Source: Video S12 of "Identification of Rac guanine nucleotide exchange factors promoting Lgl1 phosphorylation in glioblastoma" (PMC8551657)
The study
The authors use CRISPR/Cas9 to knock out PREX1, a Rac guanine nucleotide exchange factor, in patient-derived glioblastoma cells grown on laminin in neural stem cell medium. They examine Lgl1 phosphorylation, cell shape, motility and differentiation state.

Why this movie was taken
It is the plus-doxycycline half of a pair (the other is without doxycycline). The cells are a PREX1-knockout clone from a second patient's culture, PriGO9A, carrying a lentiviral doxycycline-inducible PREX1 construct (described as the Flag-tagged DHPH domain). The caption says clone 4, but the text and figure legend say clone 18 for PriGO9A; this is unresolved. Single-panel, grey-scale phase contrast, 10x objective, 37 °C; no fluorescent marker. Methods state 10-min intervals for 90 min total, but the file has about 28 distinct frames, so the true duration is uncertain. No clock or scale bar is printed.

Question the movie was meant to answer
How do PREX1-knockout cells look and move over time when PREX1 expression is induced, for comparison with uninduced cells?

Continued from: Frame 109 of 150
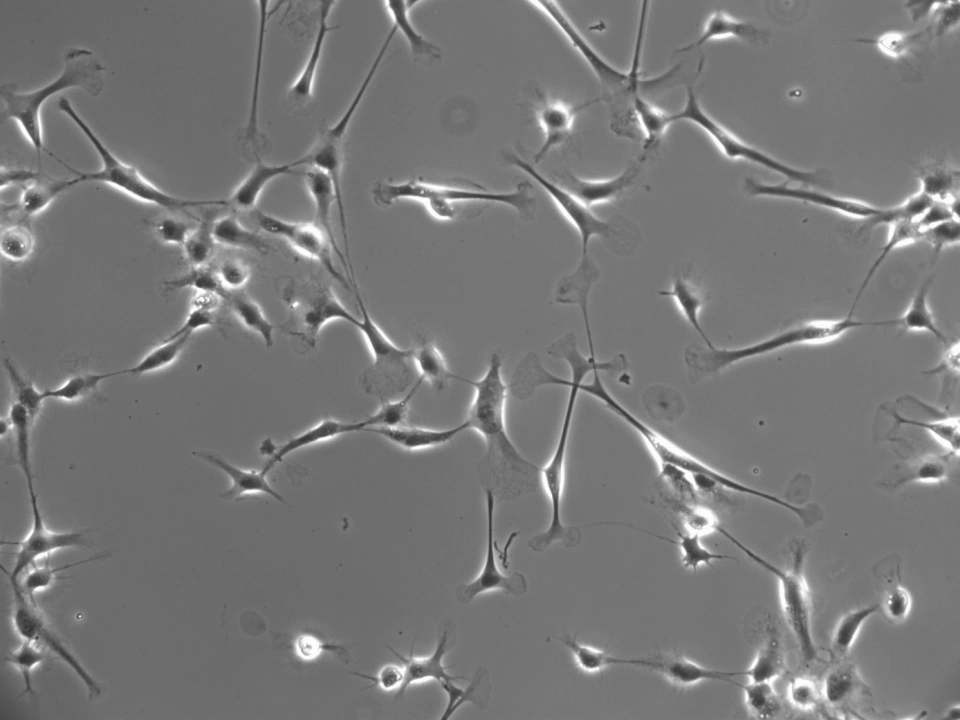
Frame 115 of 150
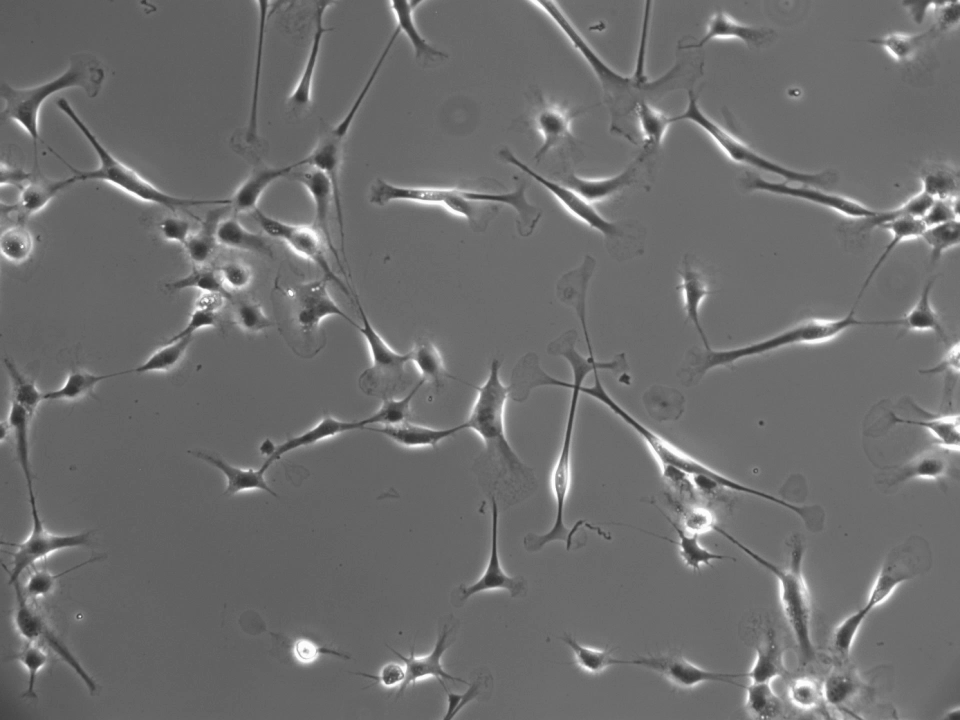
Protrusion now leads again: cells that had pulled into compact shapes respread, probably as Rac–Arp2/3 actin regains ground over contraction. The clearest is the crawler that left the branched cell, now beside the lower-right cluster. Its new sheet, on the side facing away from the cell it touched, grows into a broad lamella, and its soma flattens and stretches into the fan's base while its rear tapers onto that neighbour. It has reversed direction after contact, as contact inhibition of locomotion would predict, yet it remains tethered. The slender cell's ball likewise flattens along the arched cell's flank and spreads a thin sheet beyond it. The spiky rounded cell higher up dims without dividing, so respreading looks more likely than mitosis, though it has not yet elongated.

Contacts also end. The stretched cell frees its tip from the fan on the branched cell's upward process and keeps a fan of its own beside the gap, while the branched cell's fan narrows. The ruffled cell's lamella narrows and leaves the adjacent long spindle, which loses its side spur. Since other contacts persist, contact appears to permit separation without forcing it. The isolated sheet still survives.

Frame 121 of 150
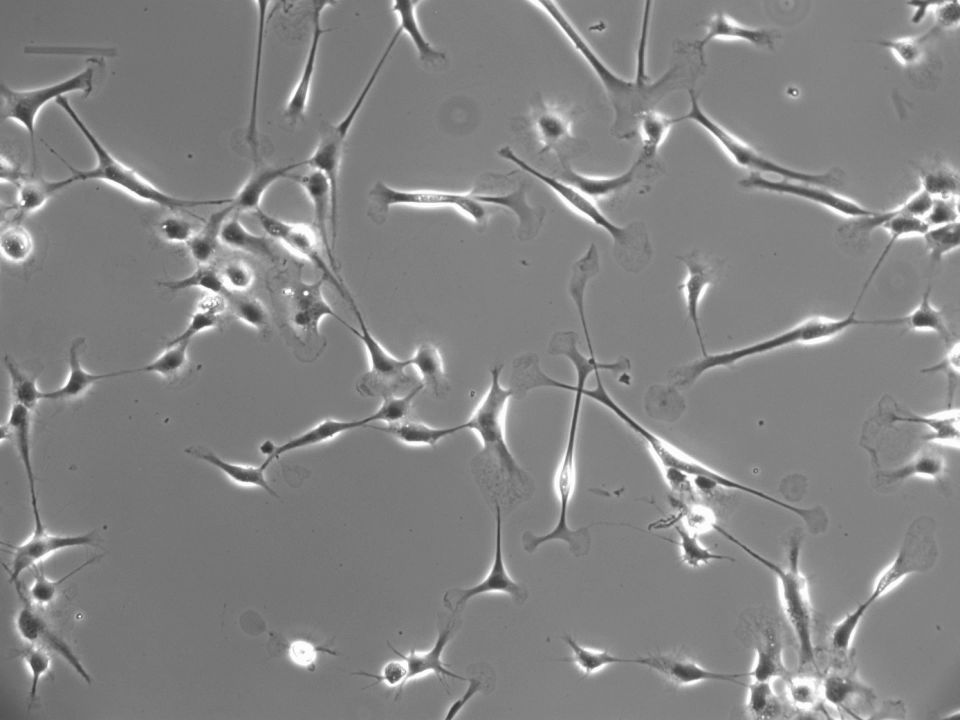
Protrusion and retraction still run side by side, with growing lamellae taking over where contacts have opened. The stretched cell spreads its freed tip into a broad, rounded fan, while the branched cell's fan it left narrows further. The cell linked by a thread to the ruffled cell loses that tether and shows thin lamella below its soma. Both fit Rac–Arp2/3 protrusion resuming after release, though timing alone cannot prove cause.

Contacts also form: one lobe of the compact cell's split front meets an arm extended by a cell low in the field, and neither retracts.

The reversed crawler near the lower-right cluster advances its fan as its rear thins, so front growth is now stretching the body. The arched cell widens both end fans; the slender cell's soma slides along its flank. By contrast, the upper-left cell's fan collapses to a ragged edge, and the spiky rounded cell spreads thinly around itself without choosing a front.

The isolated sheet now abuts the narrowed fan of the elongated cell that the former tripolar cell touches. Overlap is likely, but whether they join is unresolved.

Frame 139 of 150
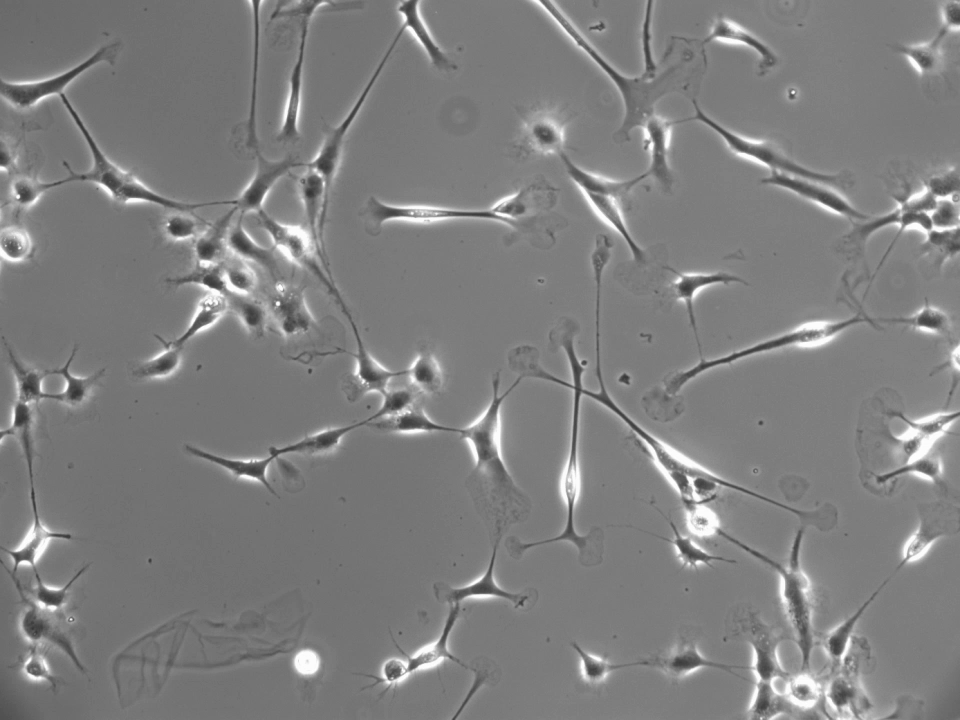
Cells again convert released rears into body movement, while one long process shows protrusion and support coming apart. The stretched cell withdraws its trailing tip and its body shifts along a contacting neighbour, as expected if myosin II contraction follows integrin release; its leading fan stays spread, though fainter. The slender cell slides to the end of the arched cell, where lobed lamella spreads ahead of its soma. Contact thus seems to serve as a track here, though the sheet's owner is unclear.

The branched cell's upward process thins to a thread early on, yet its ruffled tip stays attached, so tip adhesion outlasts the shaft. The lower-right crawler advances its soma into its fan, stretching its rear link into a filament, and the upper-left cell drops a side process to become bipolar. At the left edge a multipolar cell shortens its side process and brightens.

The bright cell low in the field loses its spikes and rounds fully; mitosis or detachment are both possible. The folded film beside it appears suddenly and is probably drifting debris, not lamella.

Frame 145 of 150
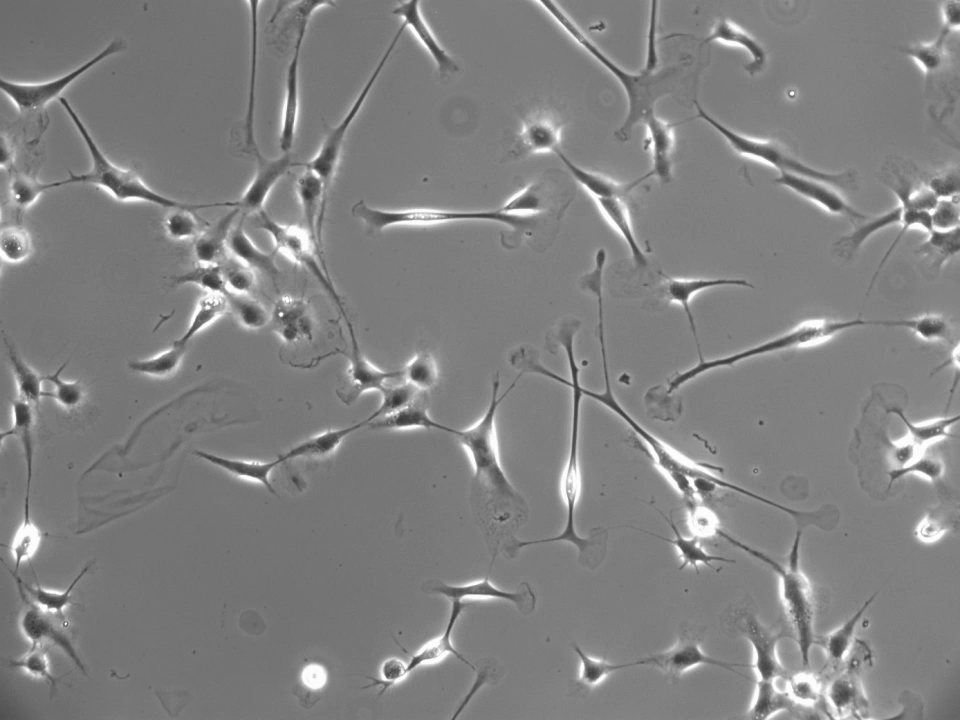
Contraction takes over in two cells as their attachments fail. The lower-right crawler, stretched between its fan and a filament to its neighbour, breaks that link, loses the fan and rounds into a bright ball, leaving a pointed stub on the neighbour. Myosin II tension exceeding adhesion would explain this; this same cell rounded and respread once before, but detachment is possible. Its changes all fall within one step, so the order of release and rounding is unresolved. The multipolar cell at the left edge also balls up, losing the side process it had already shortened, so there retraction began before rounding.

Protrusion continues elsewhere. The slender cell flattens at the arched cell's end as a broader thin sheet spreads beyond it, while the arched cell's opposite fan shrinks. The branched cell opens a small swelling partway down its thin upward process, so remodelling is not confined to tips. Below the ruffled cell, the compact cell thins the arm reaching that neighbour to a thread and becomes nearly bipolar along its two opposed lobes.

The bright cell low in the field stays round and undivided. The film has drifted, confirming debris.

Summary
These glioblastoma cells crawl on laminin by repeating a cycle. Rac–Arp2/3 actin probably spreads a lamella, integrins grip, then myosin II contraction and adhesion release bring up the body and tail. These molecular roles come from other work; the movie shows only shape and position. At frame 1, slender bipolar or tripolar cells, fan-bearing cells and clusters coexist. By frames 7–19, lamellae and processes remodel faster than somata move; by frames 37–43, several cells translocate or separate from neighbours, and one cell at the upper edge divides. Around frames 61–67, anchored tails release and bodies contract, and some rounded cells later respread (frames 67–85, 109–115). From frames 109–139, cells alternate spreading, stretching and retracting, and one slides along a neighbour. At frame 145, two cells round up as attachments fail, while a third low in the field stays round. Behaviour remains asynchronous, with no obvious population-wide shift. Frame numbers serve as times because real duration is uncertain: the file holds 25 images of six frames each, so ten-minute steps would mean four hours, not the stated 90 minutes.

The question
The movie alone answers this partly. Cells under doxycycline are motile, many remain elongated with thin processes, and many make transient lamellae. Frames 7–43 show protrusion and separation, frames 61–67 tail release and body movement, and frames 109–139 renewed spreading and translocation. Movement is intermittent, and many somata shift little while processes remodel. Set beside its uninduced partner, the induced field is livelier: bright cell features shift about 3.2 pixels per image (median; mean 4.3) against 2.2 (mean 2.7), and images one step apart resemble each other less (correlation 0.67 against 0.79). The parental culture (about 3.2) resembles the induced cells and the knockout clone (about 2.0) the uninduced ones; the first patient's pair differs the same way (4.1 against 2.2). This supports induced DHPH restoring motility, in line with slower movement after PREX1 depletion in earlier work (PMC5352422). It is not proof: each condition is one field, the induced field is sparser, equal image intervals are assumed, and expression is not visible per cell. Blind tracking of whole cells in replicate fields is needed, and the clone's identity must be settled.

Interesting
First, a thin sheet near the branched cell hangs on a beaded thread from a distant cell (frames 1–55), loses it around frame 61 and then persists to frame 145, still changing shape. A smaller disc beside the branched cell's far tip, isolated around frames 49–55, also persists and changes outline. Both could be cytoplasmic fragments with autonomous actin. A third disc, by the rounded cell low in the field, began as a lobe of that cell and barely changes, so it may be an inert remnant. Confidence is fairly high for the first and low to moderate for the second, since hidden threads are possible. Membrane and nuclear labels with LifeAct, or electron microscopy, would test this.

Second, contact does not consistently repel. One cell separates with an outward fan (frames 37–43) and a crawler reverses after touching a cell near the lower-right cluster (frames 109–115), whereas the slender cell slides along its neighbour (frames 109–145). Cells may use one another as tracks. Confidence is moderate. Scoring many collisions in both conditions, with N-cadherin blocking, would test it.

Third, crawlers round into bright balls and respread undivided (frames 61–67, 97–109), unlike the true division (frames 1–37), which shows a plate-like bar and a furrow. The crawler that rounds at frame 97 does so again at 145, after its tether breaks. This suggests contraction bursts between protrusive phases. Confidence is fairly high for the sequence and low for its cause. Myosin and Rac biosensors, with ROCK inhibition, would test it.

